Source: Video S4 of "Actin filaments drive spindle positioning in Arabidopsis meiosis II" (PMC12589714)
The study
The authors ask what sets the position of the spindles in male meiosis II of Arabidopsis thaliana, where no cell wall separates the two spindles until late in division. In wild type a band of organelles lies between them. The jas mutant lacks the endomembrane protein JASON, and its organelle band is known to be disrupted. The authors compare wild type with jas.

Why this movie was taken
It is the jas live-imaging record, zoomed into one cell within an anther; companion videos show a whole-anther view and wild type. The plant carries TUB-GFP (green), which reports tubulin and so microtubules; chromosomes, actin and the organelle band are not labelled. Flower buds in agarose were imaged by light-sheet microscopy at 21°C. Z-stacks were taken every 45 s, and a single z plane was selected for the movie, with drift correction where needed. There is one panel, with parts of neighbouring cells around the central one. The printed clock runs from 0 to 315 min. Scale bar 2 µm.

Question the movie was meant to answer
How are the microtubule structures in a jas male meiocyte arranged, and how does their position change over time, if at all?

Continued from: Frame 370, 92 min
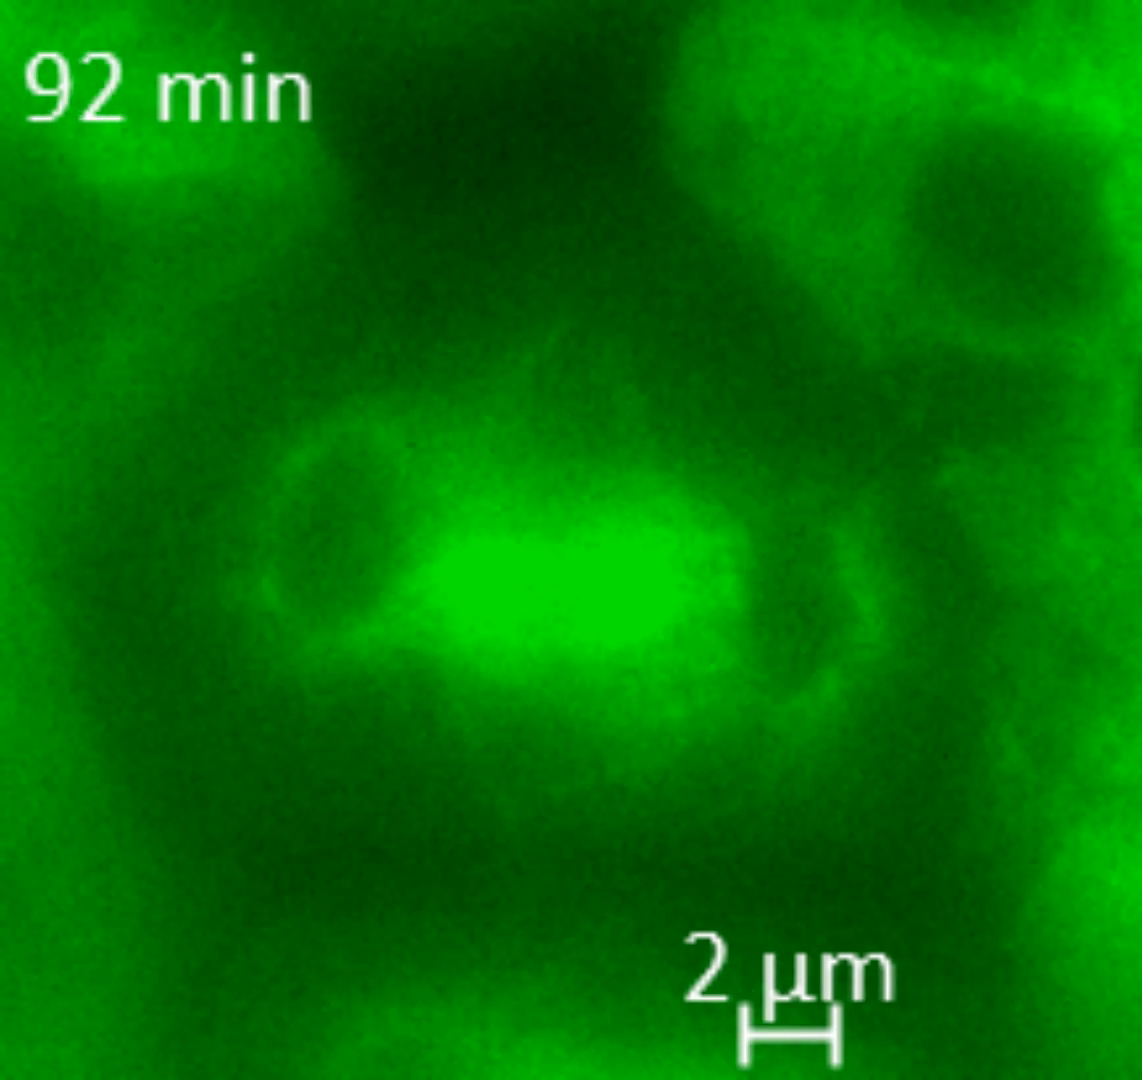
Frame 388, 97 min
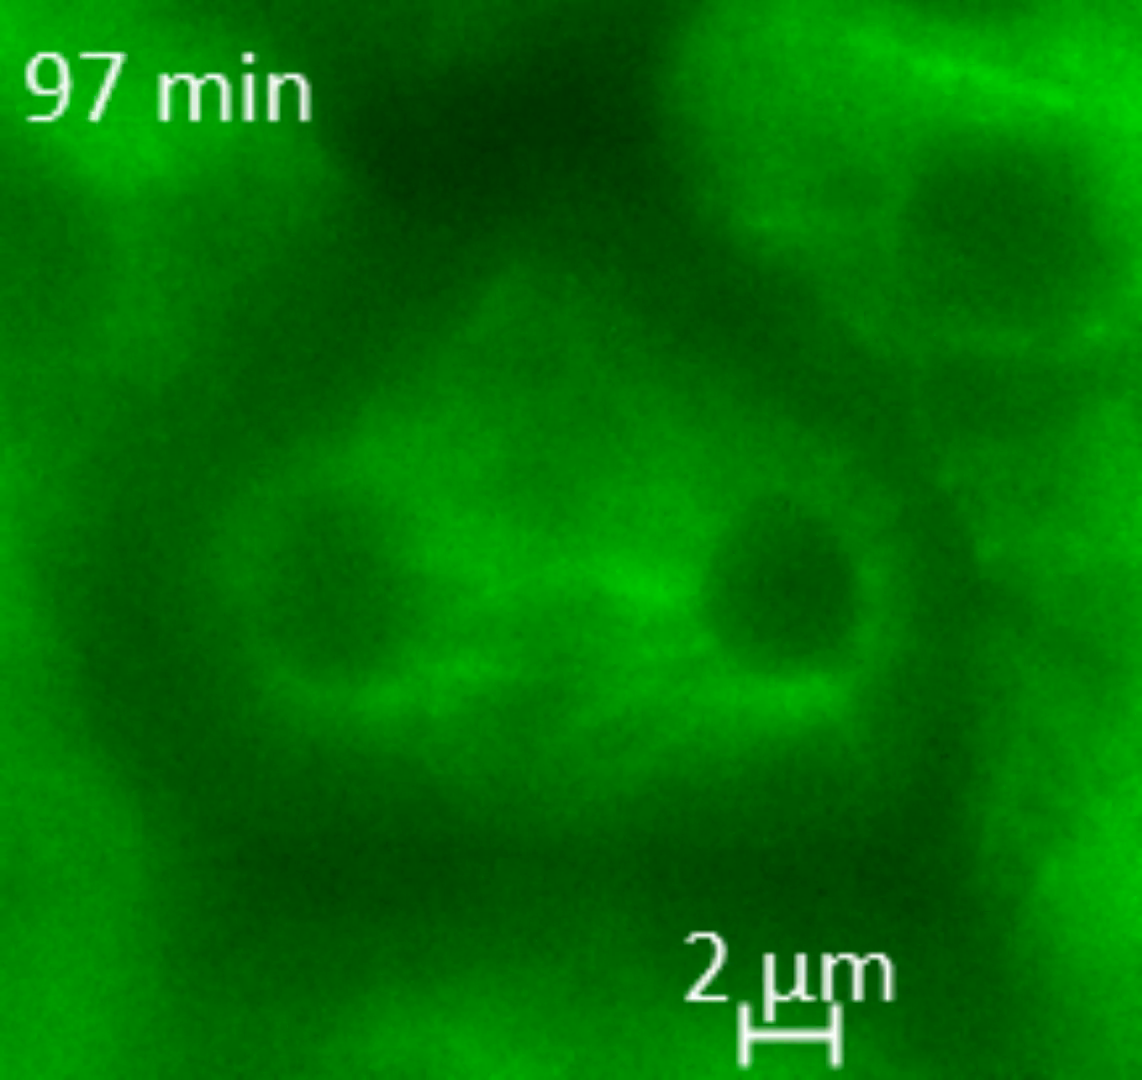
The meiocyte is dismantling its interzonal array and replacing it with a looser network around two rounded nuclei, as it moves into interkinesis. The saturated core thinned and was gone by about 94 min, leaving lengthwise bundles that faded more slowly. By 97 min only a short bundle beside one nucleus remained strong. Neighbouring cells did not dim, which supports real depolymerisation.

Meanwhile, bundles along the nuclear flanks now curve into the space between the nuclei, and fainter polymer spreads toward the cell edge. Freed tubulin probably feeds microtubules growing from the nuclear surfaces, as in the radial arrays known from other meiocytes after the first division. The pocket that was narrow at 92 min is now a round, sharply tubulin-free nucleus about 3 µm across, consistent with a sealed, expanding envelope. Its sister is blurrier, perhaps slightly out of plane.

The nuclei remain 9-10 µm apart, so losing the dense central array has not immediately let them come together. Whether organelles gather between them cannot be seen.

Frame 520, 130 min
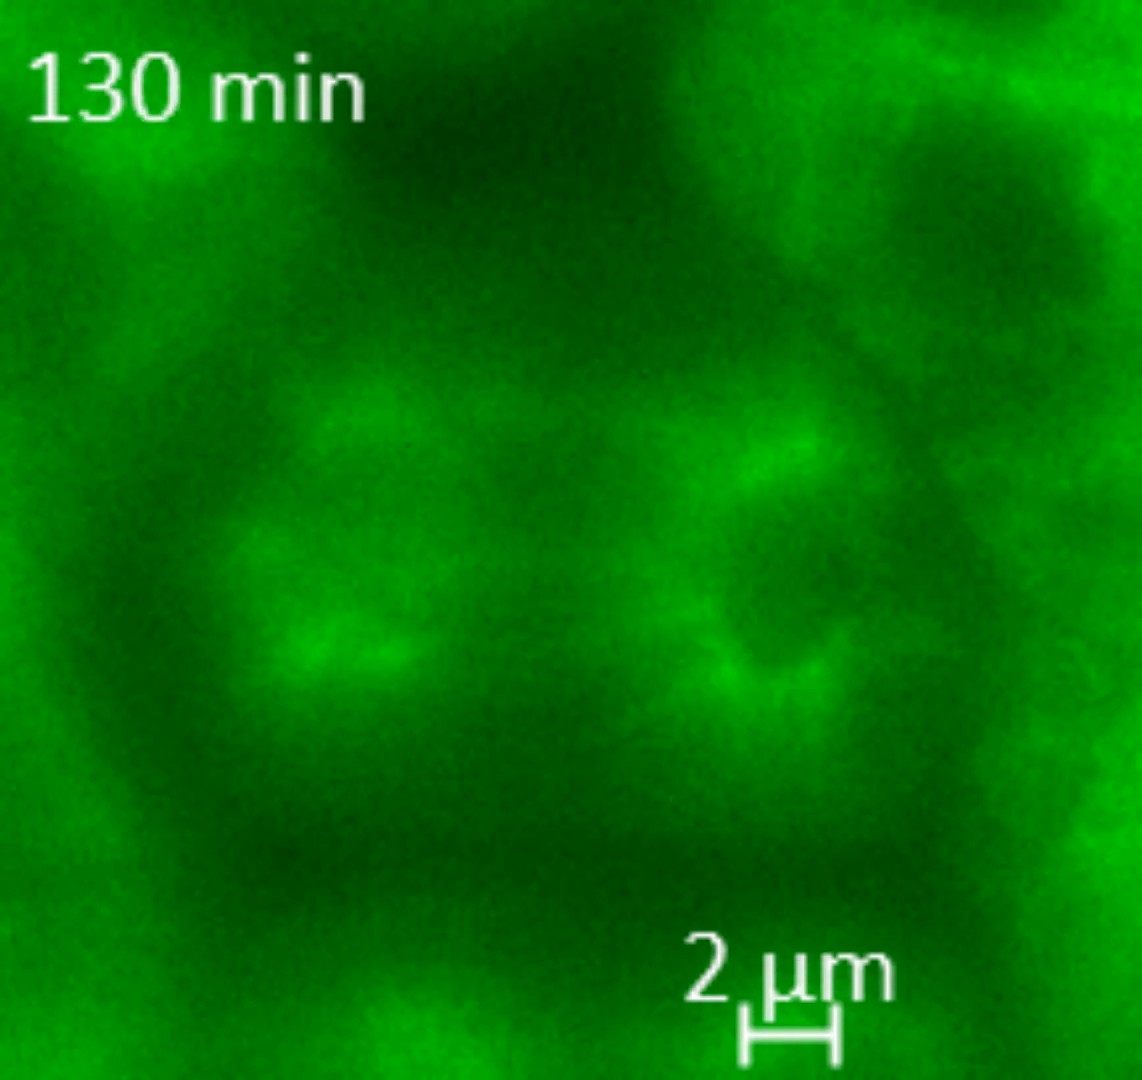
The meiocyte has spent about half an hour in interkinesis and is now preparing to enter meiosis II. From 97 to 119 min, the last strong bundle beside one nucleus dispersed into a loose network spanning the space between the nuclei. By 122-128 min that network had sorted into long bundles running from one nucleus to the other along both flanks, so the two nuclei were still linked by microtubules. The clearer nucleus grew from about 3 to 4 µm, as expected of import through a sealed envelope.

The switch came within the last two to three minutes. The spanning bundles were largely lost, leaving a tubulin-poor gap, while TUB-GFP concentrated around each nucleus. The clearer nucleus keeps a dark, smaller interior inside a thickening ring, so its envelope is probably still intact. Its sister's interior has become indistinct, but that nucleus was always blurrier and may simply have left the plane. Renewed CDK activity probably drives the change from a shared network to arrays gathered around each nucleus.

Each array is brightest on two opposite flanks, perhaps early pole foci, but no spindle axis is fixed. The arrays remain about 9 µm apart, so without JASON the two sets approach meiosis II still separate. The dark gap cannot be read as an organelle band.

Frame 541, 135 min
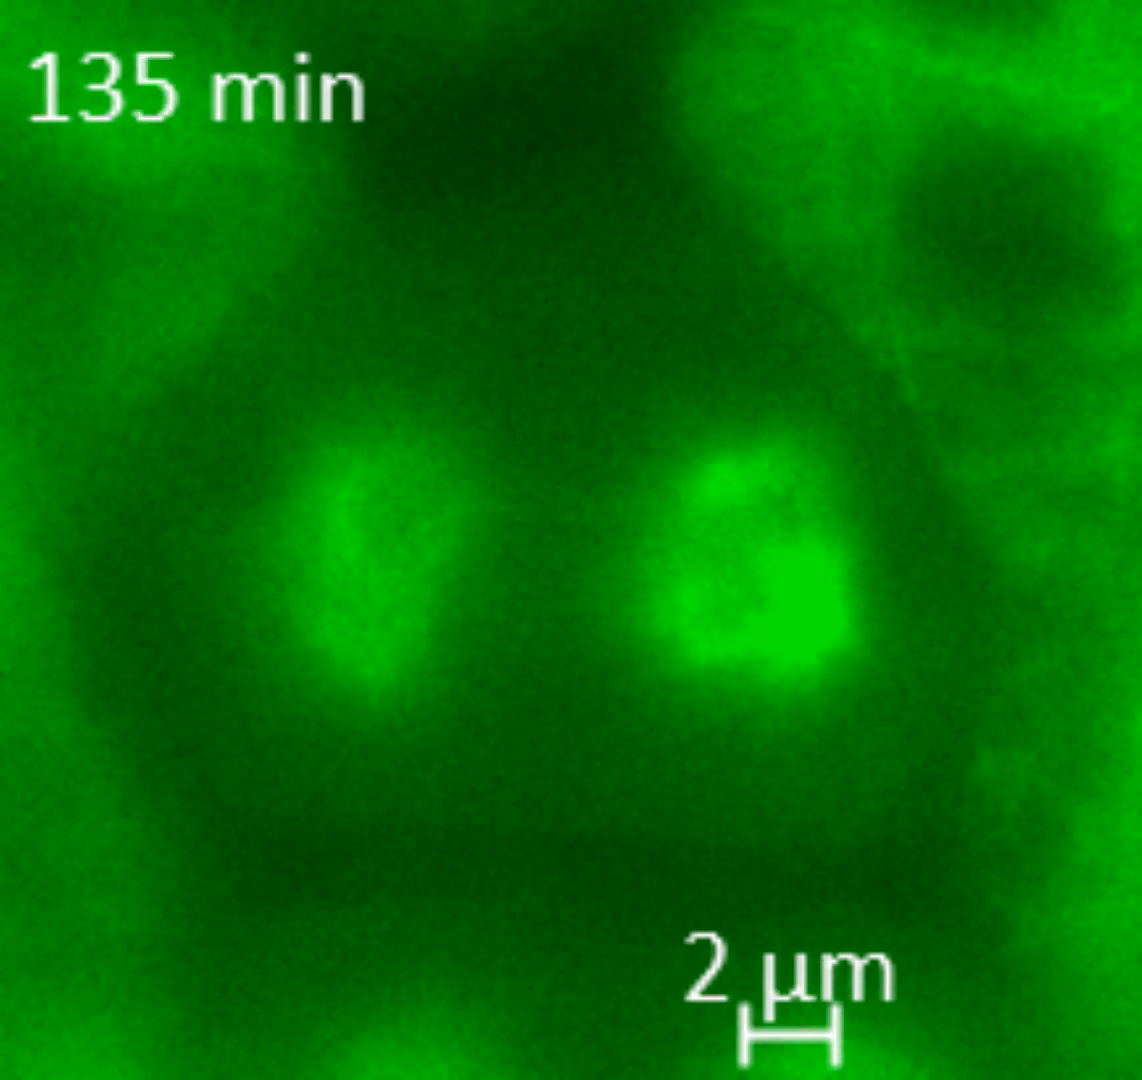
The meiocyte has opened both nuclei and is condensing two separate microtubule masses, the precursors of its meiosis II spindles. At 131 min the clearer nucleus was still round and tubulin-poor inside a closing ring of bundles, and its sister kept a faint hollow. Both interiors filled by about 134 min, probably marking envelope breakdown.

Assembly then became fast. Beside the clearer set, bundles thickened along the flank facing the cell edge, and within about a minute became a saturated mass, with a smaller focus opposite. This repeats the lopsided start of meiosis I, so the mass need not be a future pole. The sister array narrowed to about 4 × 6 µm, lying roughly across the line joining the two, though bipolarity is unproven.

Compaction and loss of cytoplasmic polymer leave a tubulin-poor gap of 3-4 µm. Array centres are about 8 µm apart, down from 9-10 µm between the nuclei. Part of this came before breakdown: by 131-132 min the clearer nucleus already lay about 1 µm further inward, once the spanning bundles had gone. That suggests the bundles had helped to hold the nuclei apart, although the ring closing on the nucleus's outer side, or a small change of plane, could mimic some of the shift. Convergence of the spindles themselves is not yet established.

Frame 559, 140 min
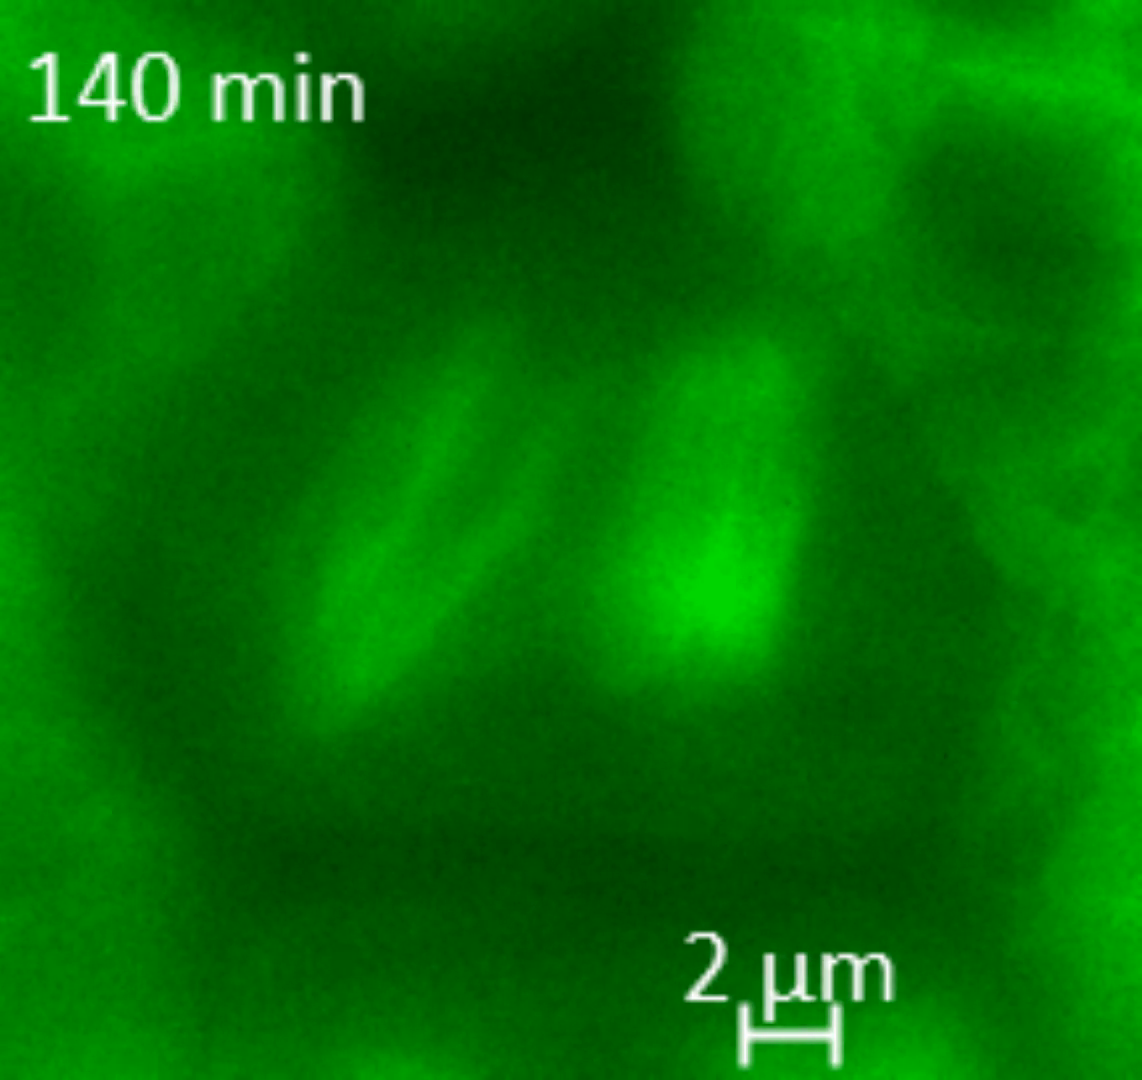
The meiocyte has turned its two microtubule masses into two elongated meiosis II spindles, and they now lie closer together. The array beside the clearer nucleus extended a narrow tip from its dense mass by 137 min, then filled out into a barrel nearly 8 µm long, still densest toward the mass's end. Its sister tilted, lengthened to about 9 µm and loosened into two lengthwise bundles, as expected of motor-driven sliding and bundling, though a focus change may add to its dimming.

The centres are now only 6-6.5 µm apart, down from about 8, while neighbouring cells stayed in place. Both spindles shifted inward by nearly 1 µm, so the approach is mutual, and the sister's inner bundle reaches toward its partner. This goes beyond reshaping alone, so real approach is now likely.

The axes converge at one end, leaving a gap of about 2 µm there and over 5 µm at the other. Loss of the organelle band probably permits this approach, but elongation in a confined cell could contribute. Fusion is not evident.

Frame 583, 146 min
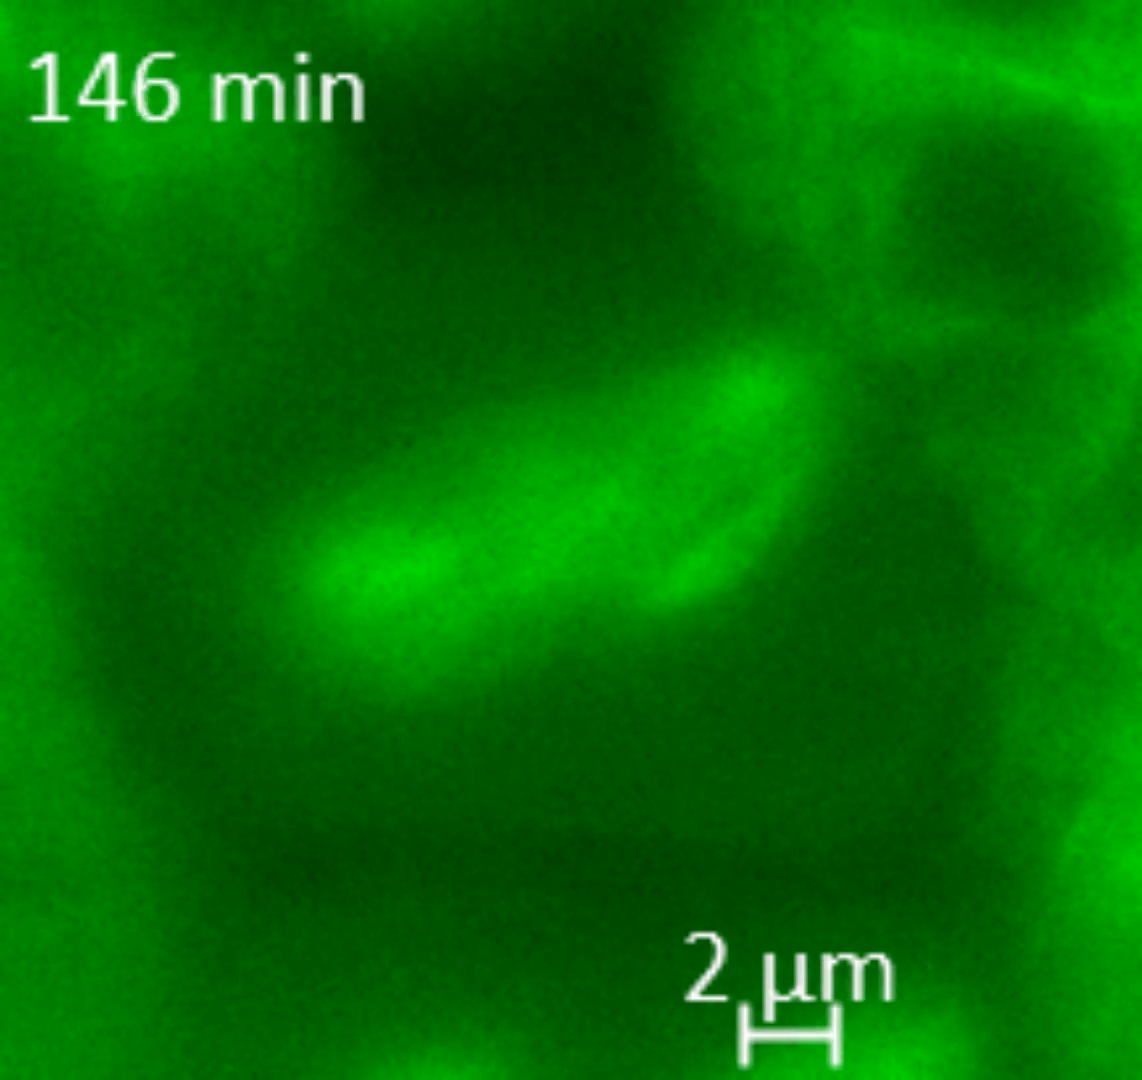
The meiocyte has joined its two meiosis II spindles into one continuous array, so separation failed before any visible anaphase II. From about 141 min the sister spindle tilted further toward its partner. By 142 min its fibres arched across the gap to the brighter spindle's dense end, while the partner bent. Contact thus ran through this arch; the notch between the formerly closest tips filled only by about 145 min.

The merged array, now about 12 µm long, runs from one spindle's outer pole to the opposite pole of the other. The dense end has dispersed, leaving a curved side bundle, so remodelling is incomplete. Crosslinkers and motors that normally build a bipolar spindle probably captured both sets of microtubules, with no organelle band to keep them apart, but the side bundle means that a final pair of poles is not yet settled.

Overlap through the plane could mimic joining, but progressive realignment favours fusion. Whether the unlabelled chromosome sets have combined is unknown.

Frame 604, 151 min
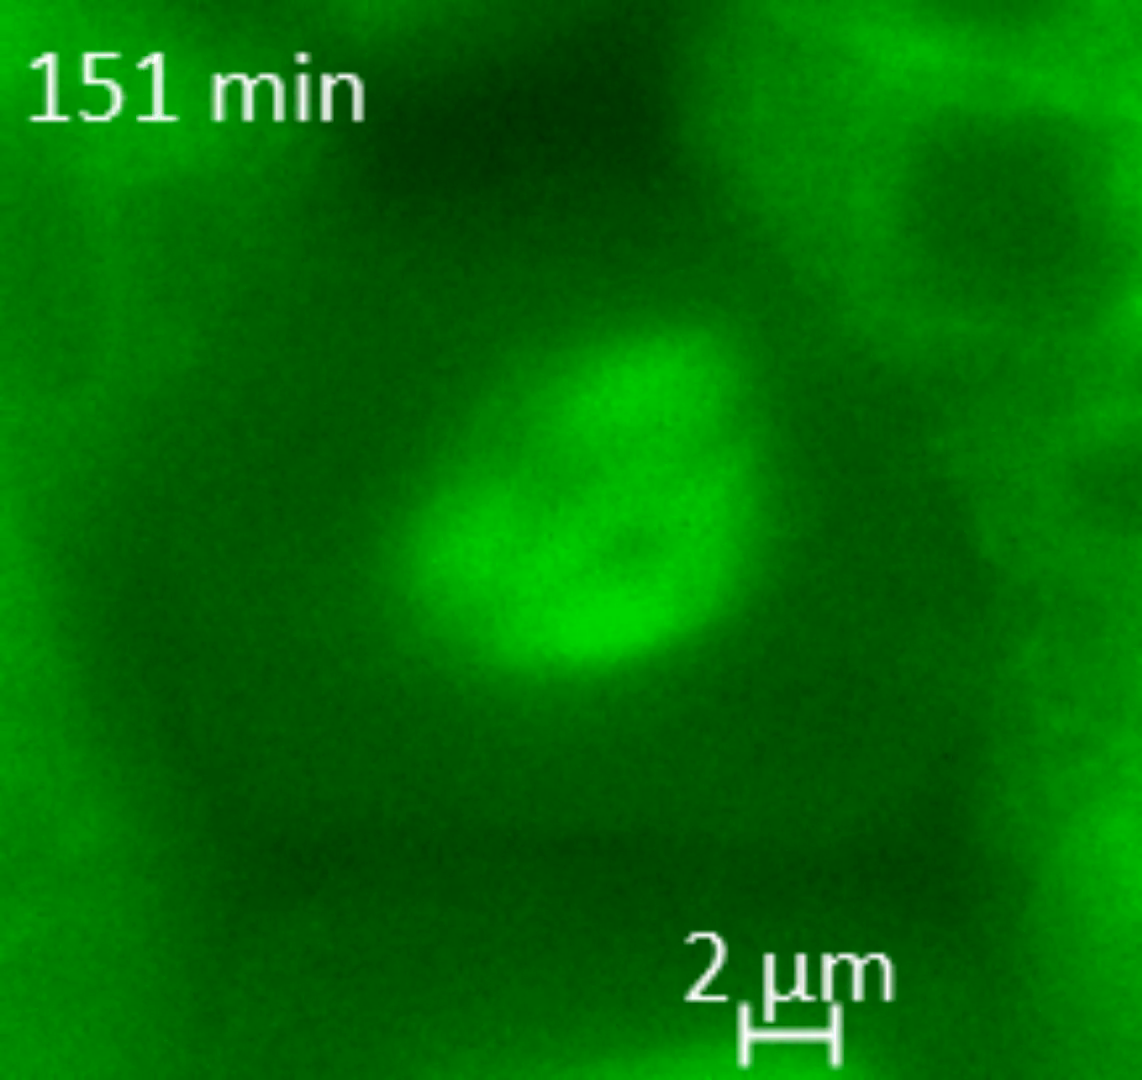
The meiocyte is drawing its joined meiosis II spindles into one compact, broad array near the cell centre, which strengthens the case for fusion. The array shortens from about 12 to 8-9 µm and widens to about 6 µm as the two ends move inward, while neighbouring cells stay in place.

The merger is not smooth. The notch beside the curved bundle deepens again around 147 min, then closes by 149 min as this bundle joins the base of the array. By 151 min three dense regions surround a weaker interior, so this looks like an unresolved, possibly multipolar array. Tripolar as well as parallel meiosis II spindles are known from earlier work on jas (PMC5853252).

Minus-end-directed kinesin-14 motors and crosslinkers probably pull overlapping microtubules together, with no organelle band to resist them. A tilt of the array through the plane could add to the shortening. The small tubulin-poor gaps might be chromosomes or spaces between bundles, so neither anaphase II nor mixing of the two chromosome sets can be claimed.

